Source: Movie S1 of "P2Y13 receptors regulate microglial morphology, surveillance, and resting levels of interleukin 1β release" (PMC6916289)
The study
The authors compare microglia, the resident immune cells of the brain, in wild-type mice and in mice lacking the ADP receptor P2Y13 (global knockout), using acute hippocampal slices and fixed tissue.

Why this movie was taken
It is part of the live-imaging comparison of undisturbed microglia, with no drug or injury mentioned for it. Microglia express eGFP under the Iba1 promoter and were imaged by two-photon microscopy 50–100 µm deep in 300 µm slices at 34–36°C. Top row: one wild-type cell (P85 mouse); bottom row: one P2Y13 knockout cell (P88 mouse). Left column: eGFP signal, as maximum intensity projections; middle: the same image binarized; right: cumulative plot, in which a pixel stays white once a process has entered it. Stacks were taken every 60 s; the printed clock runs from 00:00 to 00:19 mins (20 frames). Scale bar 20 µm.

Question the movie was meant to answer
How do the processes of each cell move over time, how much of the surrounding area do they scan, and does this differ between genotypes?

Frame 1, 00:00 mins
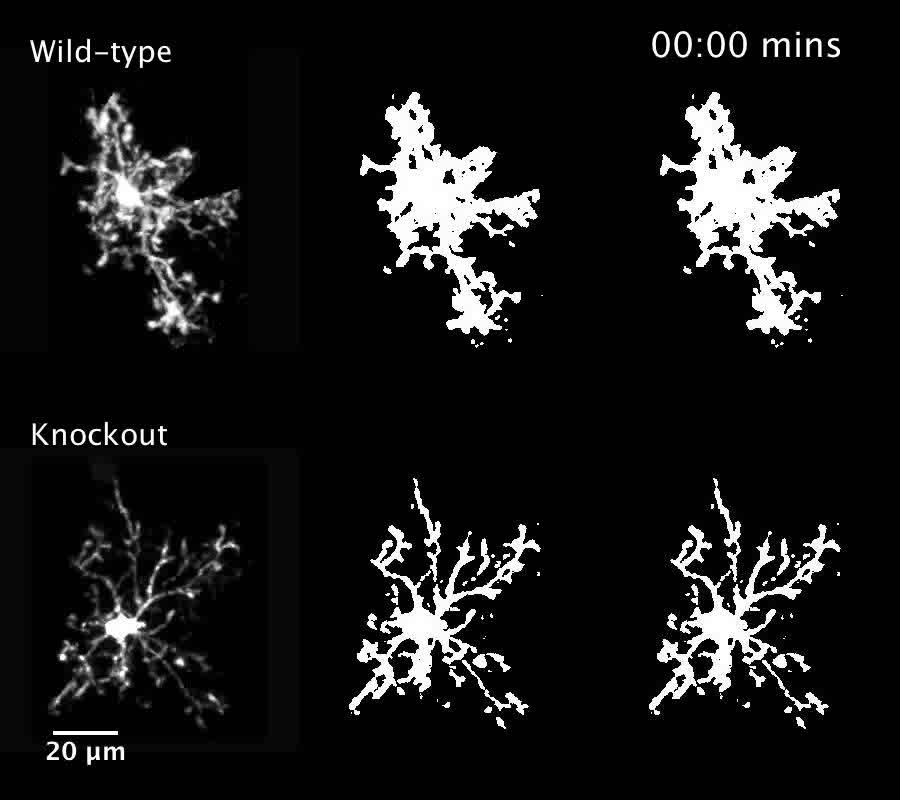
Both microglia are in the ramified form typical of surveying cells, each with a compact soma and branched processes reaching into the surrounding hippocampal tissue. Cytosolic eGFP fills the soma and arbor, so it reports where the cell extends, not receptor activity. In other work, microglia continually extend and retract these processes by remodelling actin, sampling synapses and extracellular fluid, while the potassium channel THIK-1 helps keep the membrane potential that supports ramification and surveillance. ADP, largely formed from released ATP, acts on Gi-coupled P2Y12, which steers processes toward injury; P2Y13 is a related ADP receptor whose role here is less clear. With no stimulus described, the experiment asks whether its loss alters baseline scanning.

The wild-type cell carries a dense, bushy arbor of crowded branches, with one long arm ending in a tuft. The knockout cell has thinner, more separated processes radiating from its soma, leaving more unoccupied tissue between them. This may reflect reduced branching without P2Y13, but one cell per genotype cannot establish that, and projection and thresholding fuse the wild-type's crowded branches and fragment the knockout's fine ones. The cumulative maps still match the current footprints, so they provide a baseline and say nothing yet about motility.

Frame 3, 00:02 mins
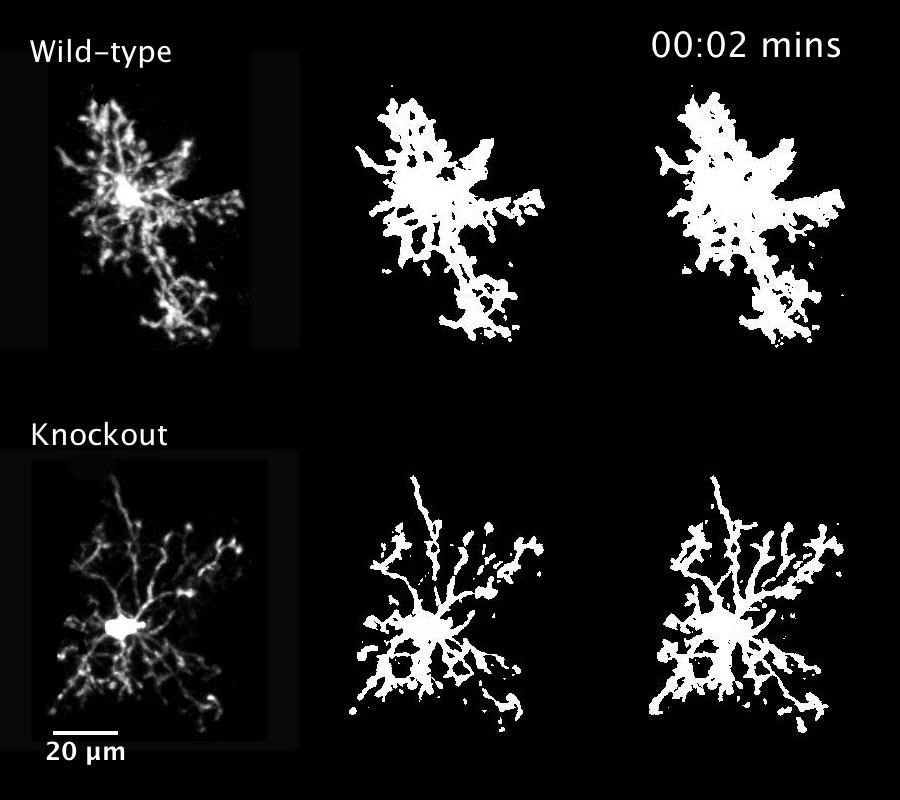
Both microglia are already surveying: they rebuild their fine distal processes while each soma and the main branches stay in place. The wild-type cell turns a forked side tip into a single tapered process within the first minute, and the tuft on its long arm opens into looping branches by the second. The knockout cell also moves without P2Y13: one distal branch forms a hooked, swollen ending, and a thin branch above the soma lengthens by about 5 µm and carries a bulb at its tip by 00:02. Advances of up to 2–3 µm per minute fit the actin-driven extension and retraction known from other microglia.

The cumulative maps now exceed the current footprints because they retain places the processes have left. Both cells gain a similar area, roughly 300 µm², nearly all of it within 2–3 µm of existing branches, but the wild-type also closes many small gaps enclosed by its crowded arbor, which the knockout hardly has. Breaks in the knockout's upper arm probably reflect dim segments falling below threshold, not severed processes, and such flicker also inflates the maps. It is too early to infer a genotype difference in scanning.

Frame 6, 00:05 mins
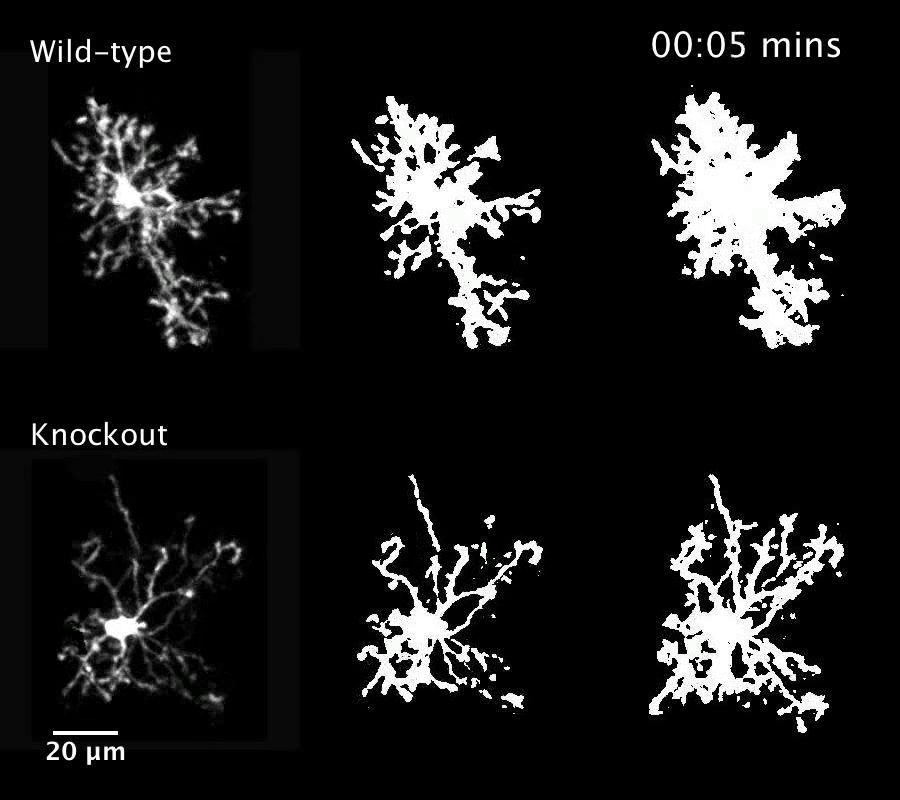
Both microglia keep redistributing membrane among their distal branches, extending some as they withdraw others, so each samples new tissue without moving its soma. In the wild-type cell, the leftward branch of the long arm's tuft shortens each minute and is gone by the fifth, while the tuft's looping branches open and one lengthens outward. A broad side arm narrows to a faint neck behind a widening tip, which probably stays attached although the binary image separates them. The tapered process opposite gains 2–3 µm.

Lacking P2Y13, the knockout cell still remodels: two distal branches curl into hooks, and a stub beside the soma appears to lengthen into a thin process. Its lower-left tip seems to withdraw late, though dimming could exaggerate this. Its upper arm keeps the same tip despite shifting breaks, supporting thresholding rather than severing.

P2Y13 is therefore not essential for process movement. The wild-type's cumulative core is nearly solid and the knockout's still porous, largely reflecting their different starting arbors.

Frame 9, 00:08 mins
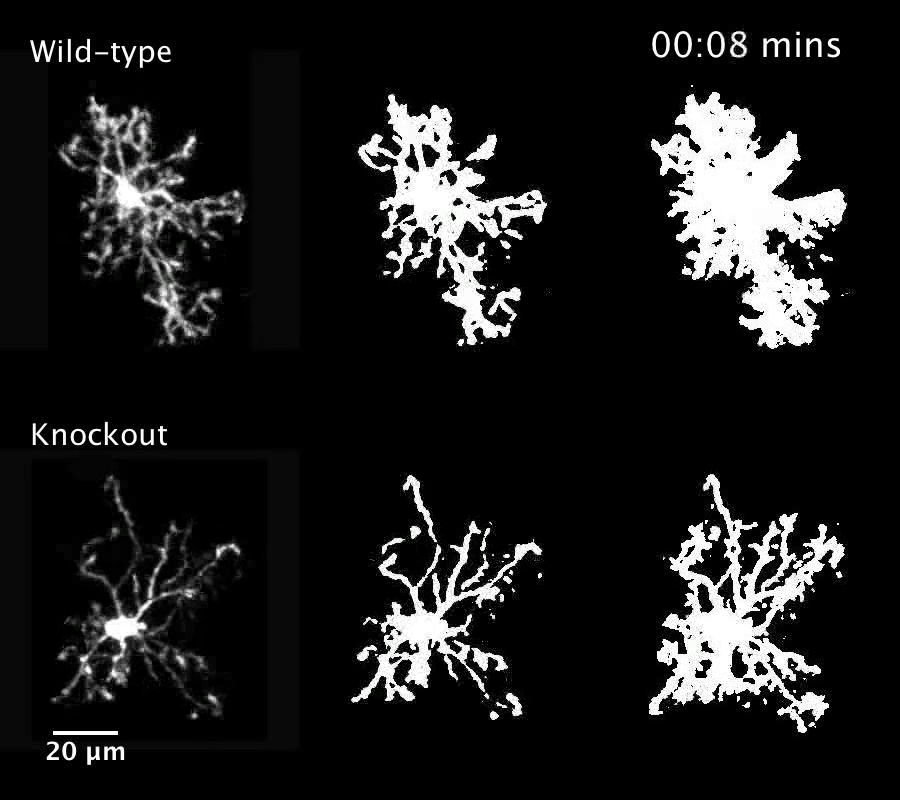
Both microglia now reverse some earlier moves, so they revisit tissue as well as reach new places. In the wild-type cell, the tapered process stays single until 00:06, then draws back 2–3 µm while a neighbouring branch grows out beside it; by 00:07 the two tips meet or overlap, making a claw-like outline from two separate processes. Whether they touch cannot be told in projection. The outward branch of the long arm's tuft pulls back and curls. The side arm's widened tip rejoins the cell at 00:06 and looks detached again at 00:08, as expected of a continuous neck that hovers near threshold.

In the knockout, one branch above the soma lengthens by about 7 µm, while the long upper arm bends its tip into a hook by 00:08. The curved branch beside that arm uncoils its hooked ending and reaches to within about 3 µm of the arm by 00:07, tipped by a small bulb. The withdrawn lower-left tip returns to ground already in its cumulative map. P2Y13 is thus not needed to reverse direction or regrow.

Such turnover probably reflects local actin assembly and disassembly in each tip. Because revisits add no area, both maps grow more slowly, and they underestimate motility, especially in the wild-type's dense arbor.

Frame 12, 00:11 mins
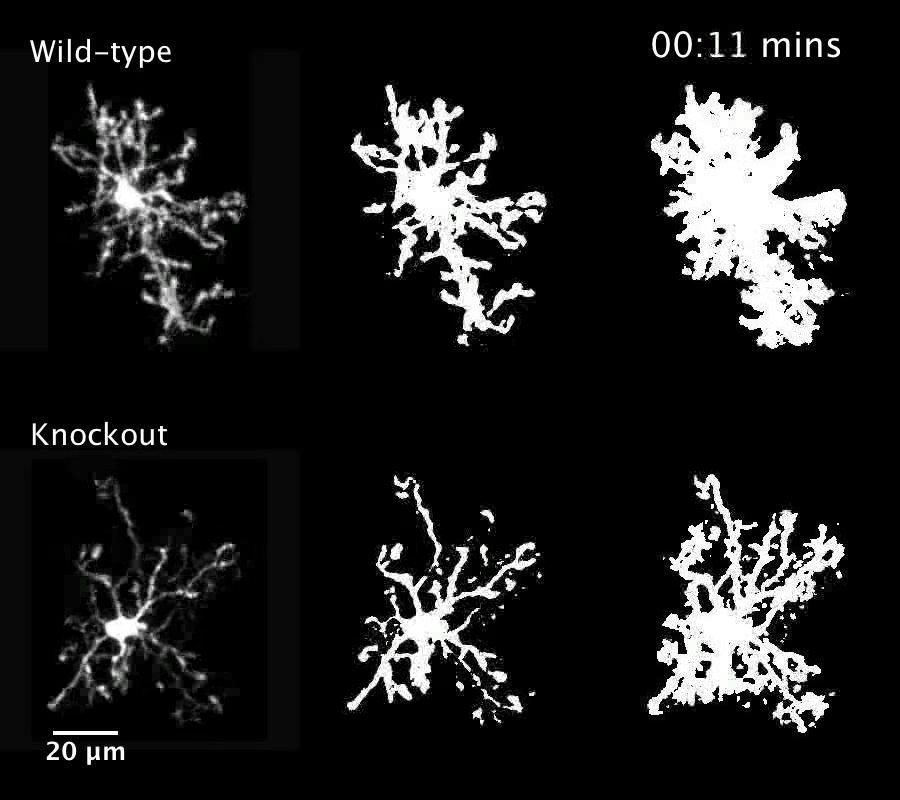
Both microglia now change the shape of their process endings as well as their length, pushing out slender tips in some places and opening rounded or looped ends in others. In the wild-type cell, a thin spike lengthens from the top of the arbor by about 3 µm, the two converged processes push their shared tip 2–3 µm outward as a closed loop, and the outward branch of the long arm's tuft extends again by about 4 µm after its withdrawal. Branches below the soma thin, opening gaps in the bush.

In the knockout, the long upper arm's hook splits into a curled fork from 00:09. The curved branch that had neared this arm withdraws by several micrometres and folds into a cup by 00:11, so its first approach ends without lasting contact. One branch above the soma shortens by about 5 µm. The thin branch next to it rounds its tip into a bulb again, slightly beyond where it carried one until 00:06, while its stalk dims below threshold. The far right process forms a loop-shaped end.

In other microglia, bulbous endings accompany surveillance and sometimes uptake, but no cargo is labelled here. P2Y13 is evidently not required to form them. The knockout's map gains slightly more than the wild-type's, with several of the largest additions at distal tips.

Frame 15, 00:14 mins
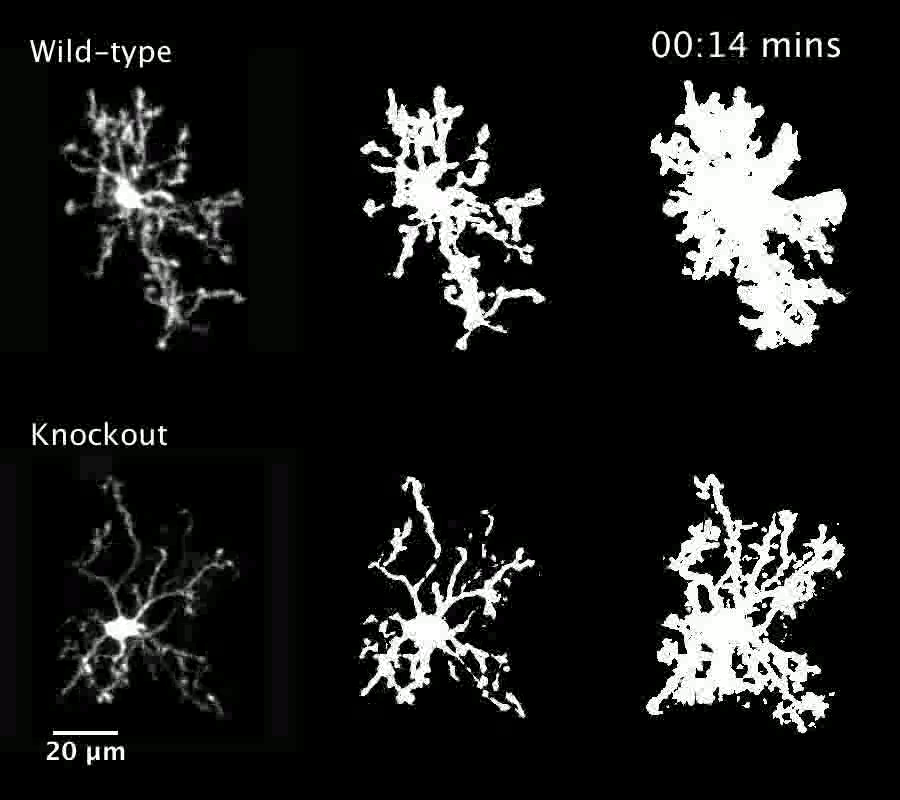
Both microglia now resolve many of the rounded and looped endings into slender processes, so those shapes are transient phases of scanning. In the wild-type cell, the loop made by the two converged processes opens by 00:13: the lower one shortens first, and the upper one draws back 2–3 µm in the last minute with a blunt end. Their meeting was therefore reversible. The long arm's tuft loses its lower hooked branch within about a minute while its outward branch lengthens by about 3 µm, and a neighbouring branch curls into a ring. A second spike rises 3–4 µm from the top of the arbor as the first, after a further small gain, shortens.

In the knockout, the upper arm's fork collapses to a single hook, and the curved branch beside it opens its cup and again extends by several micrometres toward the arm. A faint stalk reappears beneath the thin branch's bulb, consistent with a dim neck. The thick lower-left process loses its swollen end and withdraws about 6 µm in the last two minutes. Local actin turnover probably drives these opposed moves.

Both maps grow only slightly, by about 4–6%, as most movement retraces scanned tissue.

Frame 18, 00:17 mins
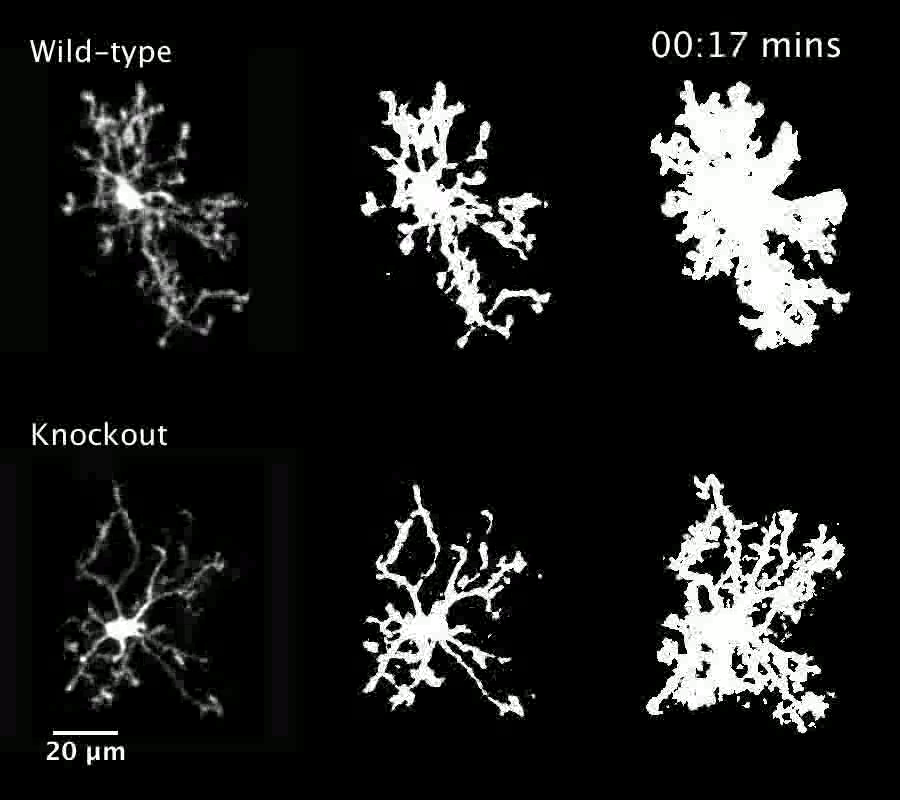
Both microglia again move some processes several micrometres within a minute, advancing one while collapsing another. In the wild-type cell, a long process below the soma holds its length until 00:15, then loses about 7 µm within a minute and ends in a bulb. The speck left near its old tip is probably a dim trailing thread. The upper of the two formerly joined processes withdraws about 3 µm more, while a separate, bulb-ended side process below it turns its tip upward. On the long arm, the tuft's ring disappears and a short lower branch develops an upturned, swollen end.

In the knockout, the curved branch crosses the last 4–5 µm to the long upper arm by 00:15, and the two look continuous by 00:16. Contact is possible, but projection could also overlay processes at different depths. The upper arm's hook meanwhile straightens and withdraws 2–3 µm, the lower-left process loses about 5 µm by 00:15 and then partly regrows, and the lower-right process becomes continuous with a broader tip. Rapid extension and regrowth thus persist without P2Y13.

The bridge is the largest single addition to the knockout's map but only about an eighth of its gain, which is scattered over many tips. The wild-type's retraction adds nothing; its largest gains come from the second spike and the tuft's outward branch.

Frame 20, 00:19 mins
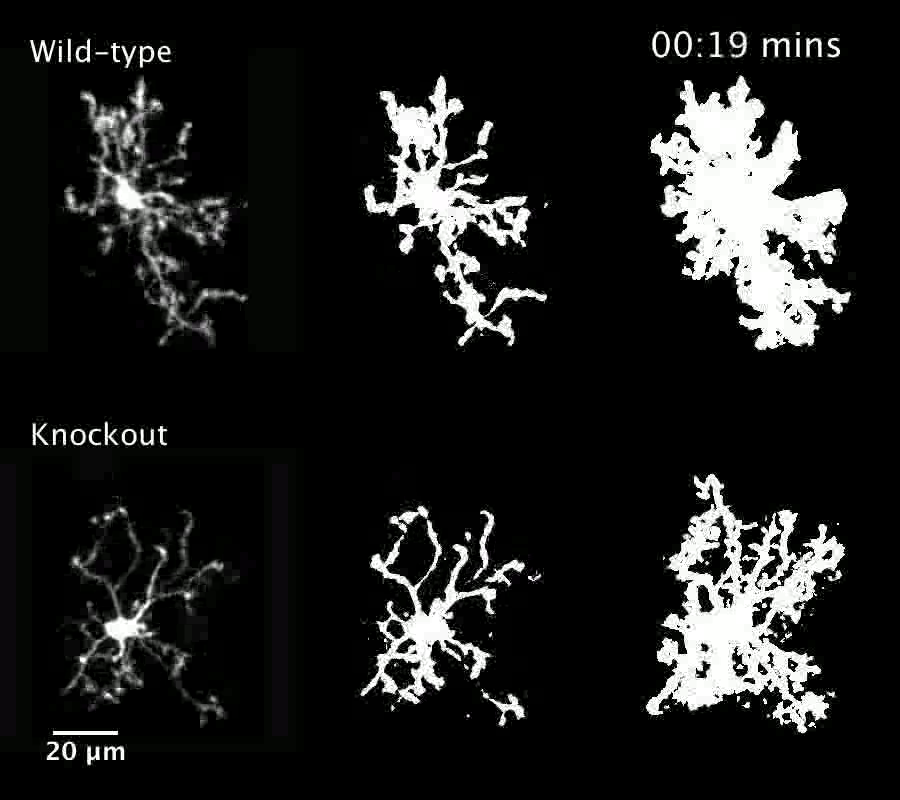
Both microglia end the recording still surveying, and both shorten prominent processes. The knockout's long upper arm gives up about 2 µm in the first minute and 4 µm in the second, bending over into an arch. Its apparent bridge to the curved branch breaks up at 00:18 and re-forms as a beaded arc, so stable contact remains unproven. The stalk beneath the thin branch's bulb becomes continuous, strengthening the dim-neck reading; the lower-right stalk fades while its tip persists, so it was probably not severed.

In the wild-type cell, the branched fan beside the soma withdraws about 5 µm, spread over both minutes, and a speck persists where its tip had been. The upper process of the formerly joined pair collapses by about 6 µm to a stub, while the separate side process below it lengthens its tip into an upturned hook. The second top spike gains 1–2 µm.

Both maps barely grow, by about 1% in the wild-type and 3% in the knockout. The wild-type's fills about two-thirds of its outline and the knockout's half, largely matching arbor density. Yet the new ground covered since the start is similar, about 1,110 and 1,040 µm², so the knockout has enlarged its smaller starting footprint proportionally more, though flicker inflates this. In this cell, losing P2Y13 leaves process motility intact; a general effect on branching or scanning needs many cells.

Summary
Ramified microglia survey tissue by anchoring the soma and main branches while extending and withdrawing fine processes. In other work this depends on actin remodelling and on THIK-1 potassium channels that help maintain the membrane potential, while blocking P2Y12 leaves baseline surveillance unchanged (PMC5783715); none of this was tested here. At 00:00 the wild-type cell has a dense bush and the P2Y13 knockout has sparser branches. By 00:05 both have reshaped their tips, and their cumulative maps exceed their current footprints. From 00:05 to 00:11 processes reverse direction and form hooks, cups and bulbs; two wild-type processes converge at 00:07 into a claw-like loop. By 00:14 that pair has separated and many endings have resolved into slender processes. A wild-type process below the soma retracts about 7 µm between 00:15 and 00:16, while the knockout's curved branch crosses the last 4–5 µm to its long upper arm by 00:15. That arm then shortens and bends into an arch by 00:19. Later movements often revisit scanned tissue, so map growth slows although remodelling continues at a nearly constant pace, with or without P2Y13.

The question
The movie answers partly. Processes of both cells extend, retract and reverse within minutes, so P2Y13 is not required for motility. The final maps have similar outlines, but the wild-type's covers about 2,470 µm² and fills two-thirds of its outline, whereas the knockout's covers about 1,950 µm² and fills half. The knockout cell therefore leaves more of its territory unscanned, largely because it starts sparser (about 920 against 1,360 µm²). It does not look sluggish: footprint gained plus lost is about 340 µm² per minute against 360, and its map grows 2.1-fold against 1.8-fold. Threshold flicker inflates these values, more in the knockout's thin branches; smoothing over time brings total turnover to about 150 against 175 µm² per minute, while the knockout's remains higher relative to its footprint. In this pair, then, less scanning fits fewer branches better than slower ones. One cell each, flattened by projection, cannot establish a genotype effect.

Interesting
First, both footprints shrink between 00:00 and 00:19, by about 13% in the wild-type and 18% in the knockout. The wild-type's stable branches also dim by about a fifth, and allowing for that removes most of its apparent net thinning, so bleaching or focus probably explains much of it, although individual retractions are real. The knockout's stable branches hardly dim, so its loss may be partly biological. Confidence is moderate. Longer recordings at varied laser power, with a membrane reporter, would test this.

Second, processes of the same cell seem to meet and part. The wild-type pair joins at 00:07 and separates by 00:13; the knockout's curved branch nears the upper arm at 00:07, withdraws, joins it at 00:16, breaks at 00:18 and re-forms a beaded arc by 00:19. This could be transient self-contact with weak self-avoidance, with or without P2Y13. Confidence is low because depth is lost. Three-dimensional reconstruction could test proximity, and photobleaching could test cytoplasmic continuity.

Third, both cells form short-lived loops, cups and bulbs, clearest at 00:11. Some loops are pairs of overlapping processes; cups and bulbs could be sampling or engulfing structures, or simply curled tips. Their function is a guess. Simultaneous imaging of F-actin and labelled synapses or extracellular fluid would show whether they capture material.

